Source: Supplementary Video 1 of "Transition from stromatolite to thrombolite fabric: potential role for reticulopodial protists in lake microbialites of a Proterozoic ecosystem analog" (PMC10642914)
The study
The authors survey the microscopic eukaryotes living in and on microbialites (layered or clotted carbonate built by microbial mats) of Green Lake, Fayetteville, New York, and ask whether single-celled organisms with net-like pseudopodia could alter the layering.

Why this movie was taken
It is part of the basic description of a naked protist often noted in live microbialite material, called the "free-form reticulate protist". It has a pigmented cell body (greenish-brown to yellowish-brown) and pseudopodia that the authors call reticulopodia. Specimens are untreated, in Petri dishes, seen by light microscopy with no fluorescent marker described; colours are not from a reporter. Native pennate diatoms are also visible. The file joins three time-lapse clips, one after another, with different scales: the bar is 100 µm in the first frame and 250 µm in the last. The supplement says elapsed time is noted in each clip, but no clock is visible in the first or last frame; the paper describes the time-lapses as spanning seconds to minutes. The frame interval is not given.

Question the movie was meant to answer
What, if anything, do the cell body and pseudopodia of this protist do over time on a flat surface?

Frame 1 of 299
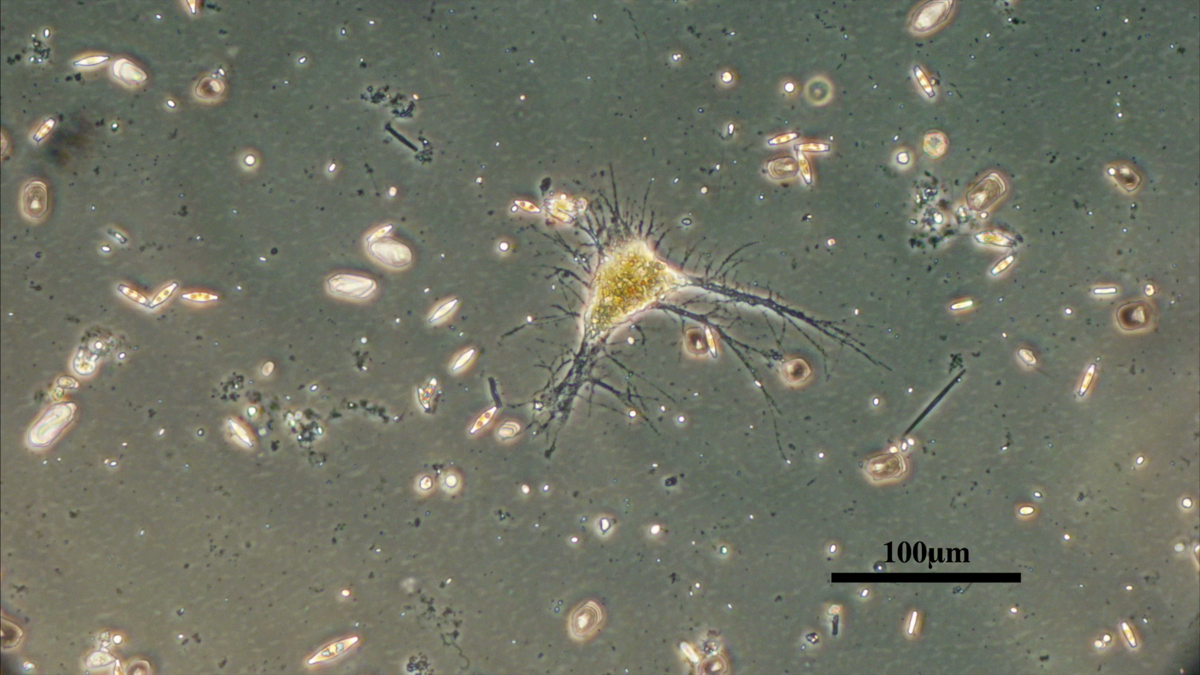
This naked protist is a single cell whose pigmented, granule-packed body, about 50 µm across, feeds and explores through pseudopodia. In other reticulose protists, such as foraminifera, the pseudopodia branch and fuse over microtubule bundles, carry granules both ways, stick to surfaces, and can extend or withdraw within seconds to minutes. Whether this species uses the same machinery is not shown here. The time-lapse asks whether the body and its network reshape or travel on a flat surface, which bears on whether such cells could disturb microbialite layers.

At the moment the cell is spread and apparently attached. Its cytoplasm is drawn into thick trunks at the corners of the body, the longest reaching roughly 110 µm, and each trunk splits into fine tapering branches. Short, thin projections fringe the opposite margin. The angular body suggests that the anchored trunks are pulling on it, though one frame cannot show tension or a direction of travel. Most branches end freely; strands cross and seem to join mainly in the lower trunk, so the array is more tree-like than net-like. Pennate diatoms lie around it and some touch branches, but capture is not evident. The body's pigment could be its own or come from digested algae.

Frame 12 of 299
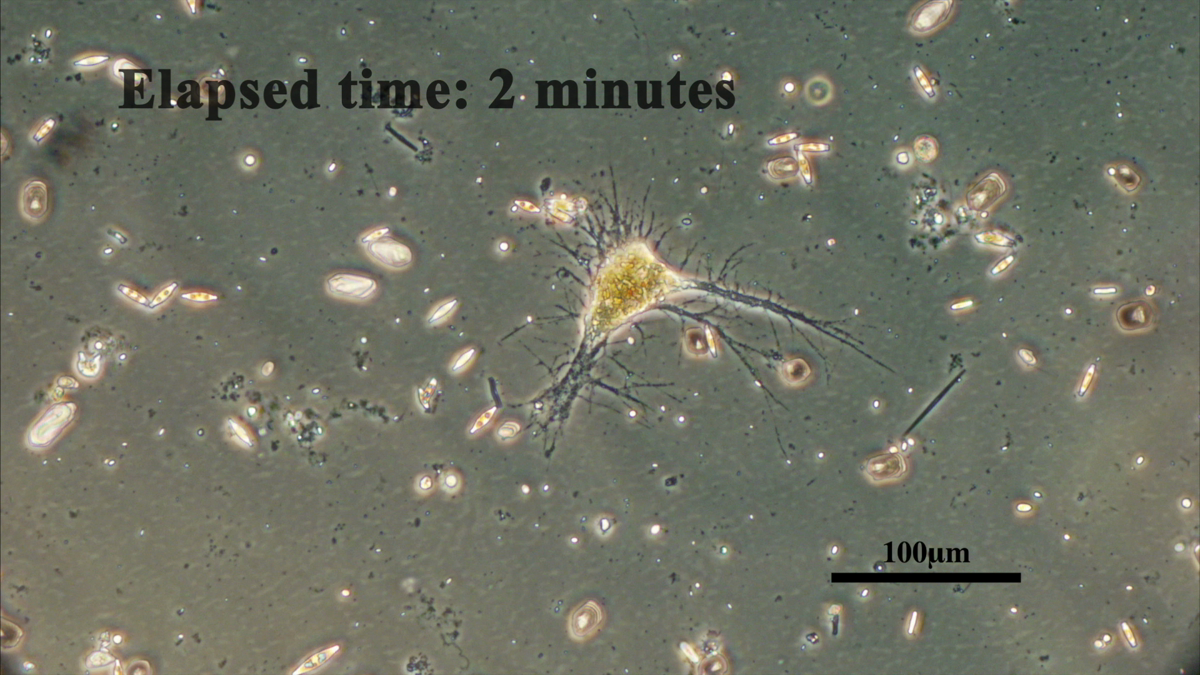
The protist holds its spread, anchored posture, and any remodelling so far is confined to its finest branches. The pigmented body keeps its angular outline and position, and the thick trunks keep their course and reach. Among the thin side branches of the lower trunk, some strands look slightly rearranged, and the tip of the longest trunk may have advanced by a few micrometres; both changes are near the limit of what can be resolved. Branches this fine could change by local extension and withdrawal while the trunks stay stuck down, but no transport along them can be seen.

Time is passing: a pennate diatom near the lower edge shifts by roughly 9 µm, probably by gliding, while most of its neighbours stay put. The diatoms touching the pseudopodia are not drawn in, so there is still no sign of capture. "Elapsed time: 2 minutes" fades in as a fixed caption, probably giving the whole clip's duration, so no rate can be calculated yet.

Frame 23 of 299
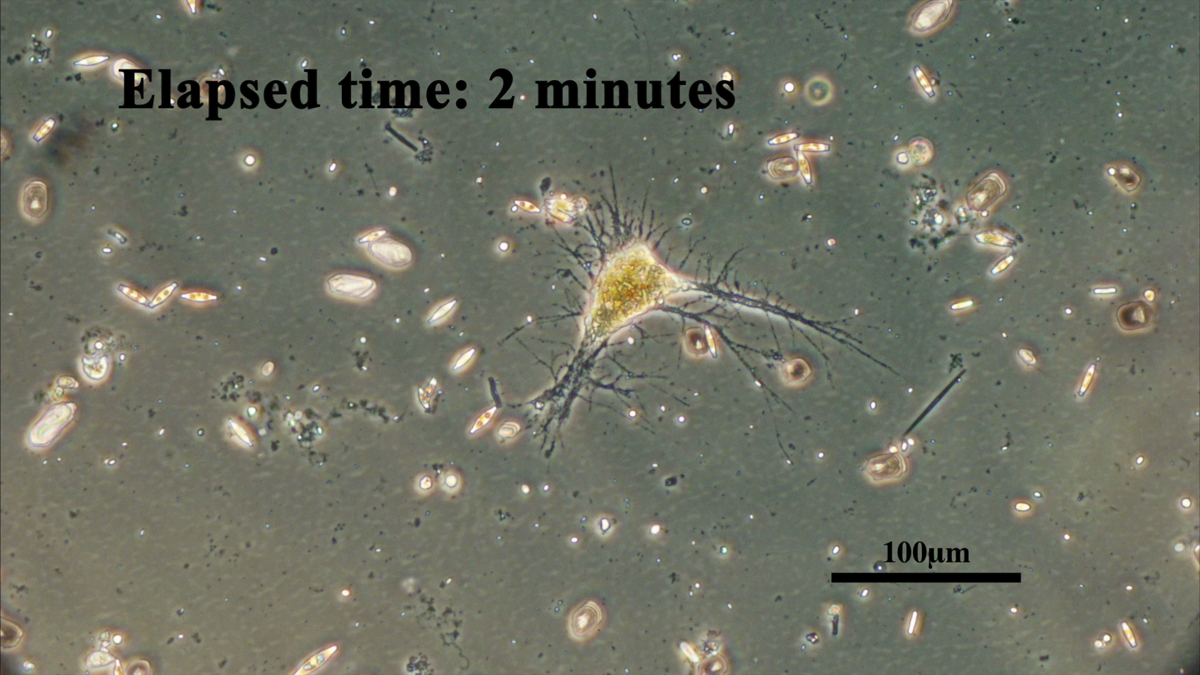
The protist is reworking its fine pseudopodia and slowly lengthening its longest one, while the thick trunks keep their course. Along the lower trunk, side branches that lay in a loose spray are rearranged into a differently angled fan, and this is clearer than the marginal changes noted earlier. The longest trunk's tip gains another 2 to 3 µm, so it is now roughly 5 µm beyond its starting point. The thinner branch system beneath the body may also reach a few micrometres farther. The body keeps its angular outline, with a shift of only about 1 µm. This pattern fits thin branches extending, withdrawing or swinging while thicker trunks stay attached, probably letting the cell probe new surface without travelling.

The rearrangement appears as a single step late in the interval, with the scene frozen before it, so the clip holds each exposure for several video frames. The stillness is therefore not evidence of a pause by the cell. A few small neighbouring cells also shift in that step, beyond the pseudopodia, so the protist need not have moved them. No diatom is drawn in.

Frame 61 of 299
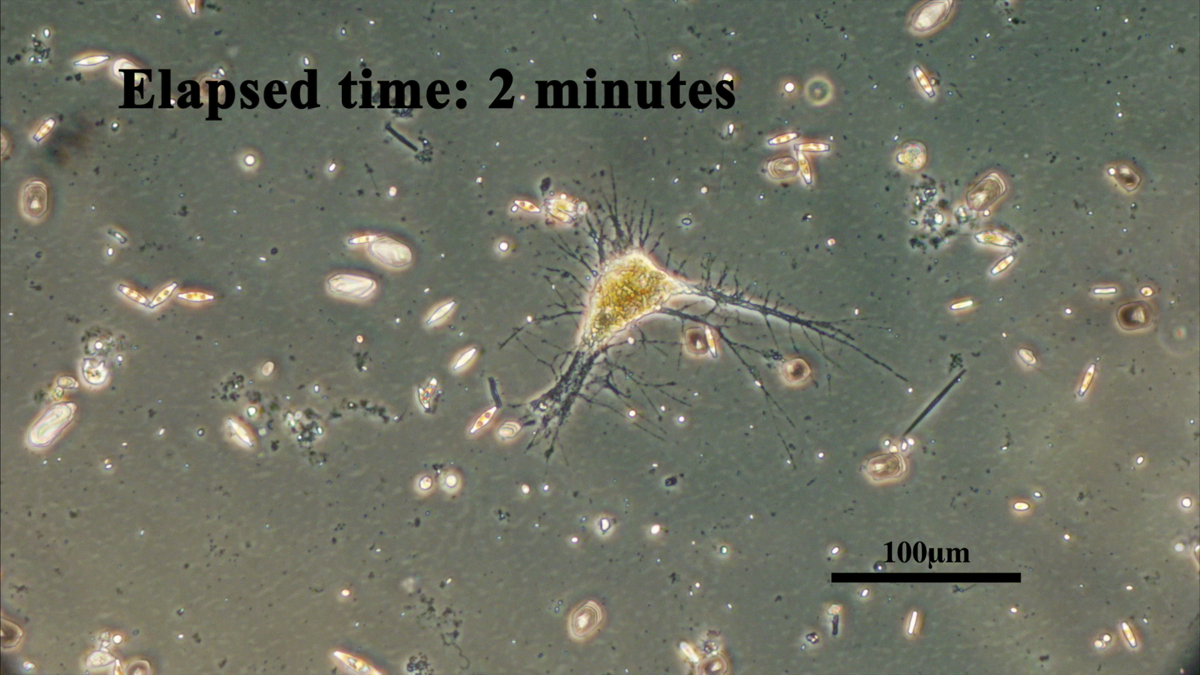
The protist keeps lengthening its longest pseudopodium while its body begins to slide slightly the other way, so the attached trunk still supports growth at its far end. The leading branch's tip goes roughly 6 µm farther along its existing course, about 10 µm beyond where it started. The branch beneath the body gains at most a few micrometres, and the fine branches of the lower trunk are again rearranged. The body's upper margin draws down about 4 µm and its pigmented mass shifts about 3 µm toward the lower trunk, a hint that cytoplasm is moving that way, although no flow is visible.

This uneven growth fits exploration in one direction, with little movement of the body so far. The diatom near the lower edge swings round and ends about 25 µm away, well beyond the protist's reach and probably by its own gliding. Diatoms touching the pseudopodia are still not drawn in, so the extension yields no visible capture.

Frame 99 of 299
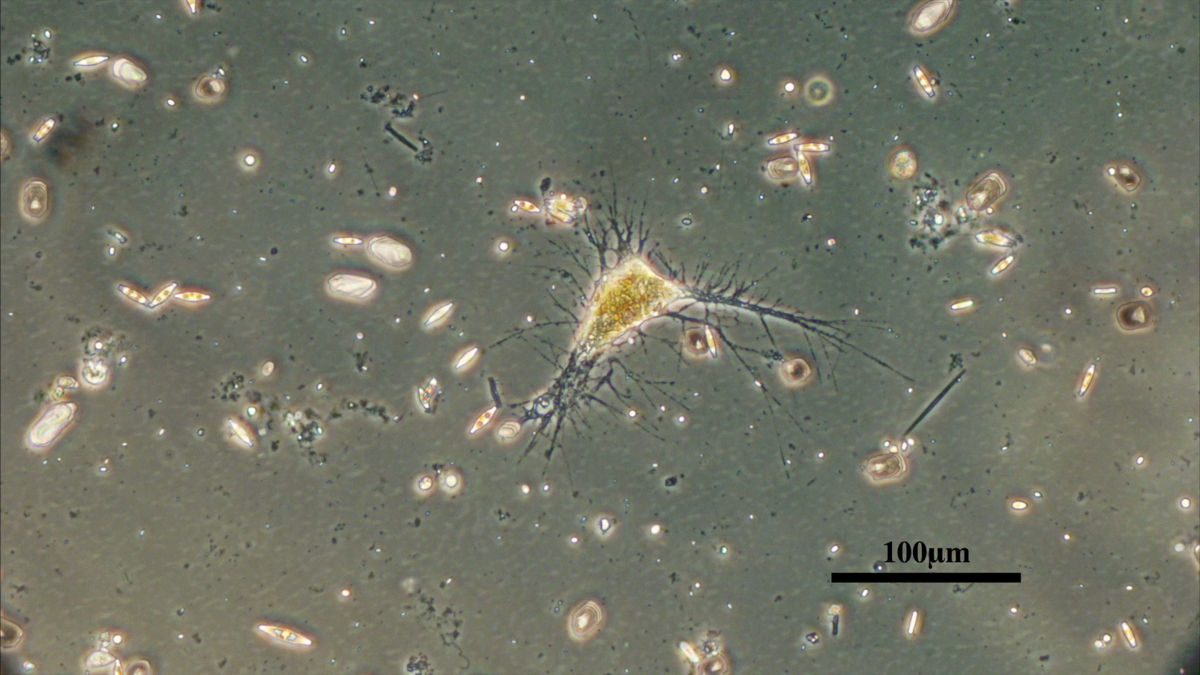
The protist has slowed its outward growth, but its pigmented body is sliding toward the lower trunk. The body's upper margin draws back about 4 µm, leaving paler lobes or vacuole-like spaces at the bases of the fringing projections, while its opposite edge pushes a similar distance into the base of the lower trunk. The whole mass therefore shifts, not just one margin, and with the smaller shifts before it has moved roughly 10 µm, a fifth of the body's width. The trunks keep their courses, so the body is probably moving within an anchored array, by streaming or by pulling on the lower trunk; no flow is visible.

The longest pseudopodium gains at most 2 to 3 µm, near the limit of measurement, while the tip of the branch beneath the body swings slightly sideways rather than advancing. The fine branches of the lower trunk form another spray of straighter, separate spikes, so local turnover continues.

The diatom near the lower edge moves about 40 µm, and another beside a larger cell turns in place; both are beyond the pseudopodia, so probably move independently. Those touching branches stay put, with no capture.

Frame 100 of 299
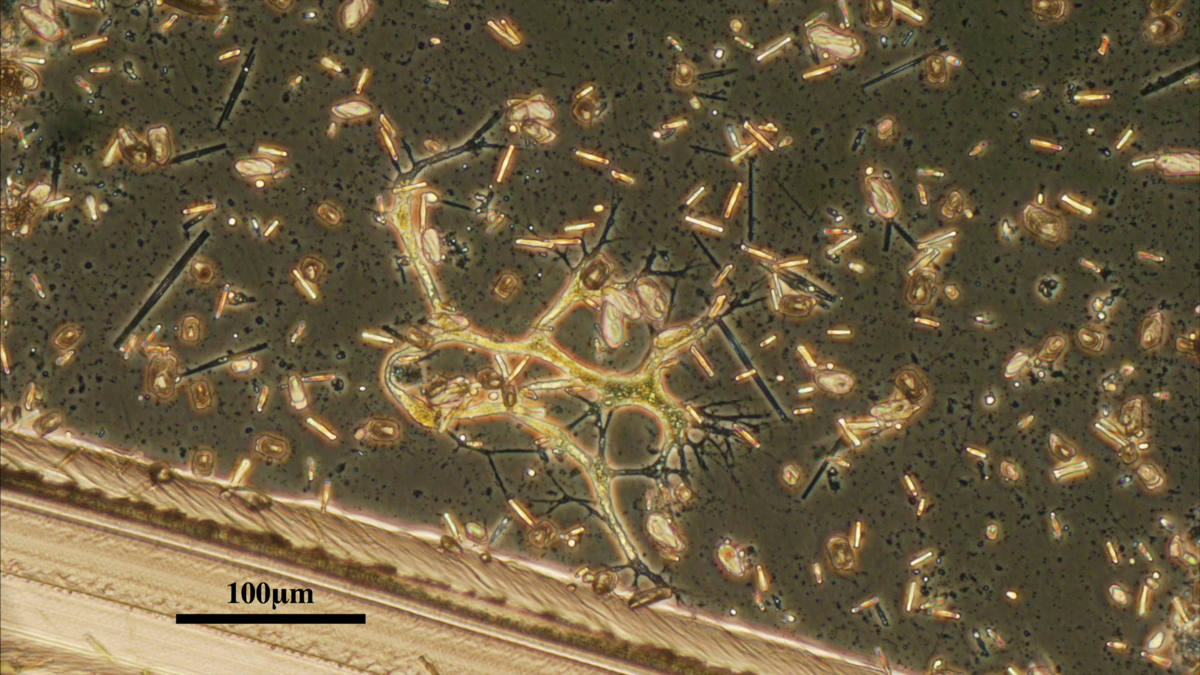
This is a new clip, so the protist's different form is not a change since the last frame, and whether it is the same individual is unknown. Here the protist has no compact body. Its pigmented, granular cytoplasm is spread through broad strands across about 270 µm, at the same scale as before, with the densest granules in a hub at one side. That suggests the body itself can be drawn out into the network, so body and pseudopodia need not be fixed compartments.

Several strands appear to join into closed loops, so this array is net-like where the first was tree-like, probably through fusion of meeting branches. Thin, dark, forked tips still fringe the strand ends, and the lowest strand reaches the edge of a scratch-like groove in the surface.

Diatoms crowd within the loops and along the strands. The cell may have gathered or surrounded them, but the surface is thickly strewn with diatoms and one frame shows neither capture nor ingestion.

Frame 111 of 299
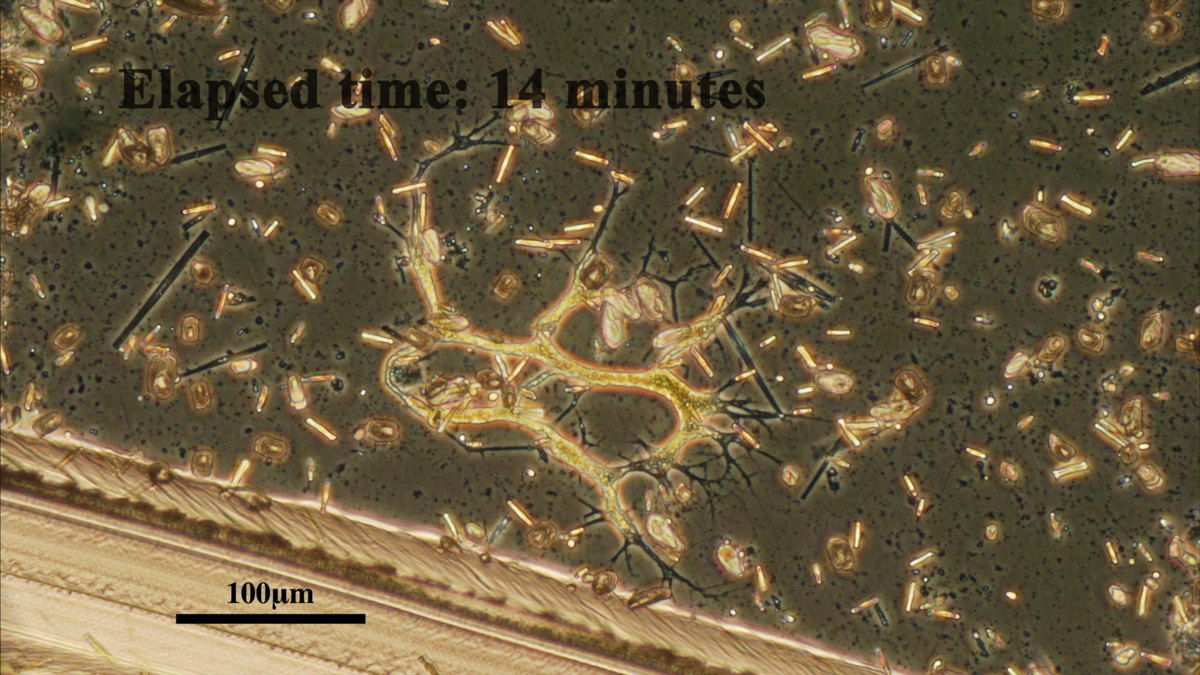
The protist is shifting its cytoplasm through a network that stays attached, and remodelling the network's loops as it does so. The granule-rich hub sits about 20 µm farther toward the margin with the fine spikes. The far end of the upper trunk and the outer bend on the opposite side have thinned and lost pigment, so cytoplasm has probably flowed from those arms into the hub, although no flow is seen directly.

Beneath the hub, a thin cross-strand no longer connects and the loop there has opened wider, so these connections can be broken as well as made. Fine tips have also changed: a forked spray above the network is now one straighter strand touching a diatom, and thin branches reach farther along the groove and beyond the hub.

All this appears in one step, presumably between exposures. Most diatoms, even those inside the loops, stay put, so the cell reshapes around them without visible capture. The caption's 14 minutes probably covers the whole clip.

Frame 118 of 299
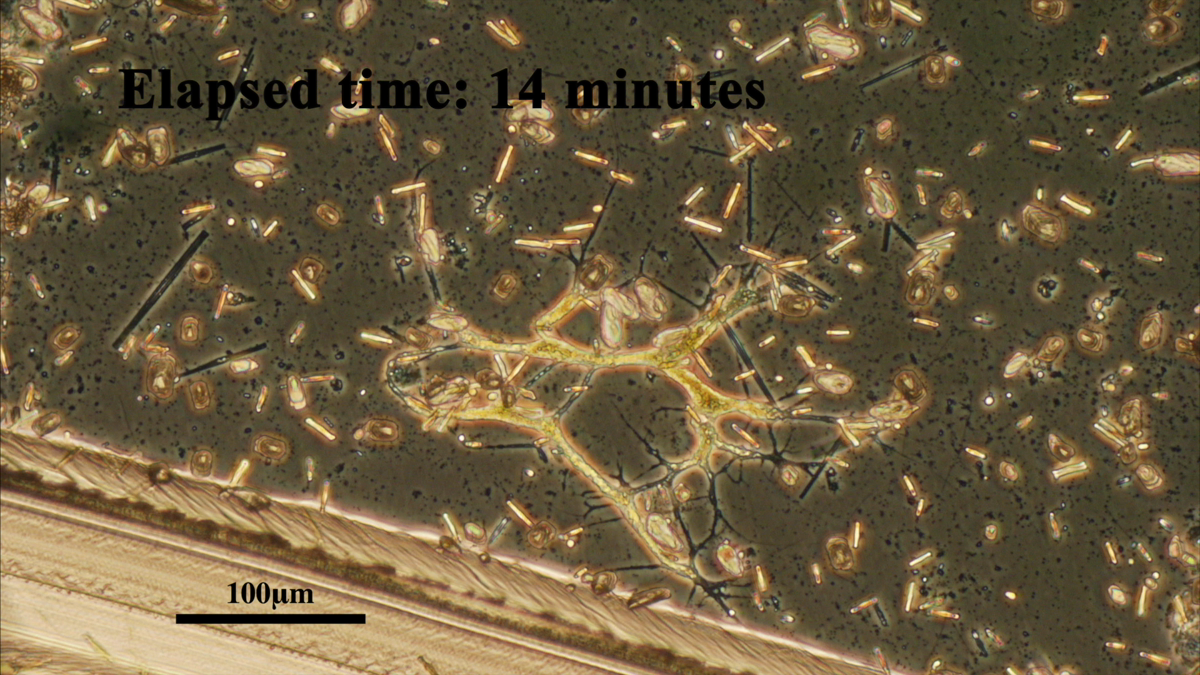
The protist is moving its cytoplasm across the surface, draining trailing arms and filling leading ones, which begins to look like slow travel by remodelling rather than crawling as a compact body. The upper trunk on the trailing side has lost its forked tip and most of its pigment, leaving a thin strand with remnants near the diatoms. On the opposite side, the hub has split its dense granules between two arms, and the outer one now reaches roughly 25–30 µm farther, with fine branches beyond it among more diatoms. Cytoplasm has probably streamed between them.

The central loop has opened wider: the lower trunk is thinner and straighter, consistent with tension, and the thick bridge that closed the loop beneath the hub is reduced to slender strands. The lower trunk also extends farther along the groove, ending in dark forks.

The changes come in two steps, so their true speed is hidden. Most diatoms keep their places as cytoplasm passes, still without clear ingestion.

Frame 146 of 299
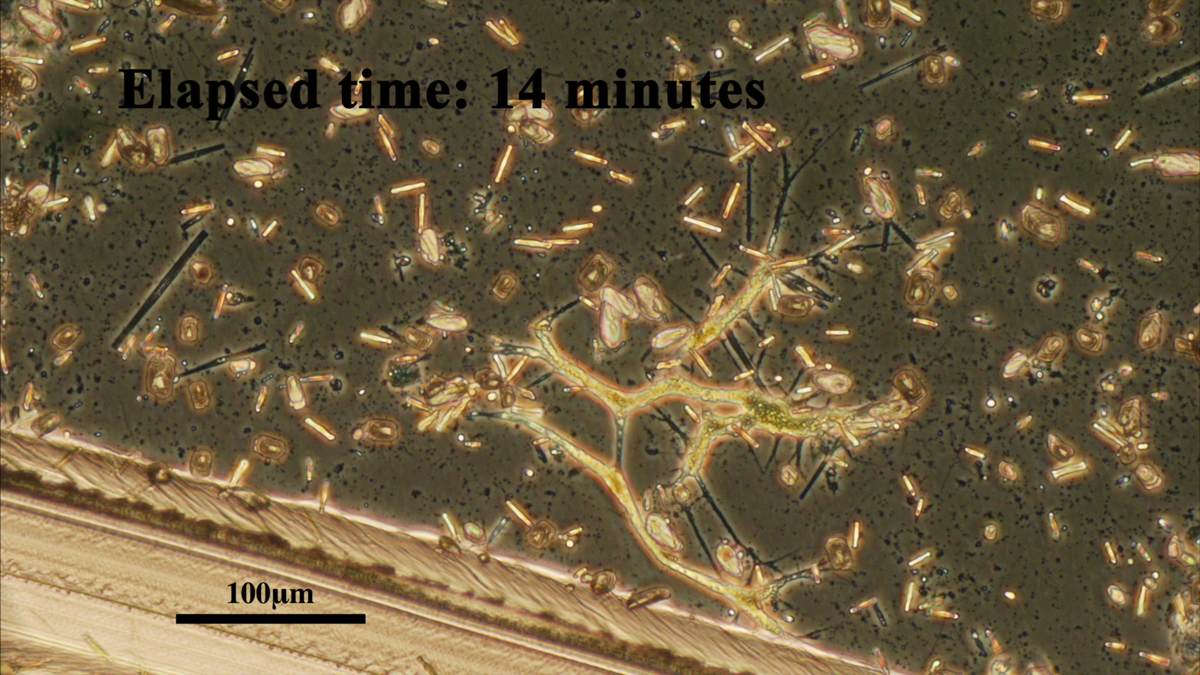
The protist is now clearly travelling by remodelling its network: cytoplasm leaves the trailing side while the leading arms fill and extend. The rear loop has opened and its two arms have drawn back roughly 50 µm to pale, tapering ends. Meanwhile, the lower trunk's pigmented end has advanced roughly 55 µm along the groove. The densest granules have shifted about 35 µm into the outer leading arm, probably by streaming. That arm has turned the thin, dark strand ahead of it into a granular trunk for 35–40 µm, as far as the diatom cluster where its branches already ended, so it fills an existing path rather than reaching new ground.

Filling is reversible: the thinned bridge beneath the hub is again a thick, pigmented strand. A cross-strand between the upper and lower trunks persists and straightens, and both trunks bend sharply where it attaches, suggesting tension. The upper leading arm's connection to the main trunk has become very thin or broken.

The retreating arms leave their diatom clump behind, so enclosing diatoms in a loop did not commit the cell to eating them.

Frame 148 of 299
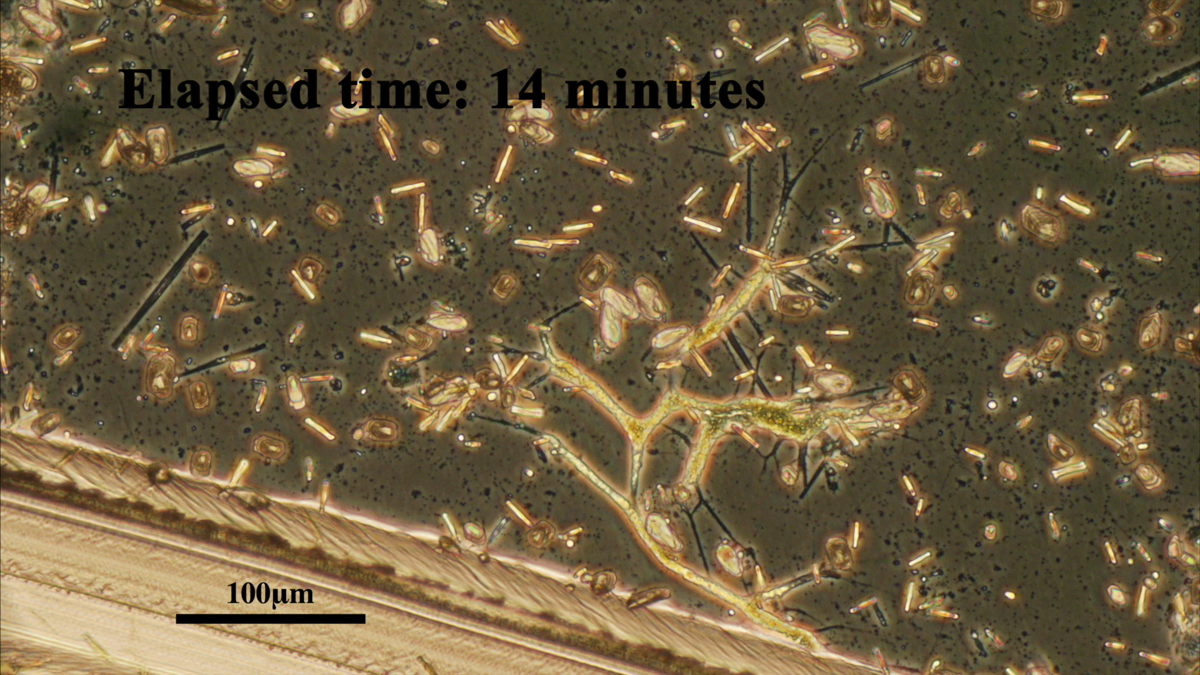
The protist is hauling in its rear while extending its front, and it takes up the slack by shortening and merging strands. On the trailing side, the forked end of the upper trunk has drawn back and the lower trunk has thinned and paled, each leaving fine dark threads along parts of its old path. The lower trunk's tip has meanwhile advanced roughly 20 µm along the groove, probably supplied by cytoplasm from behind.

The cross-strand is now shorter, thicker and pigmented, and its upper junction sits about 15 µm closer to the lower trunk. Contraction or loss of rear anchorage could cause this, as cytoplasm enters the strand. Next to the hub, the small gap between trunk and bridge has nearly closed, so neighbouring strands are probably zipping together and fusing.

The upper leading arm still seems tethered by a faint thread, making complete separation less likely. The dense granules have barely shifted, and nearby diatoms mostly stay put.

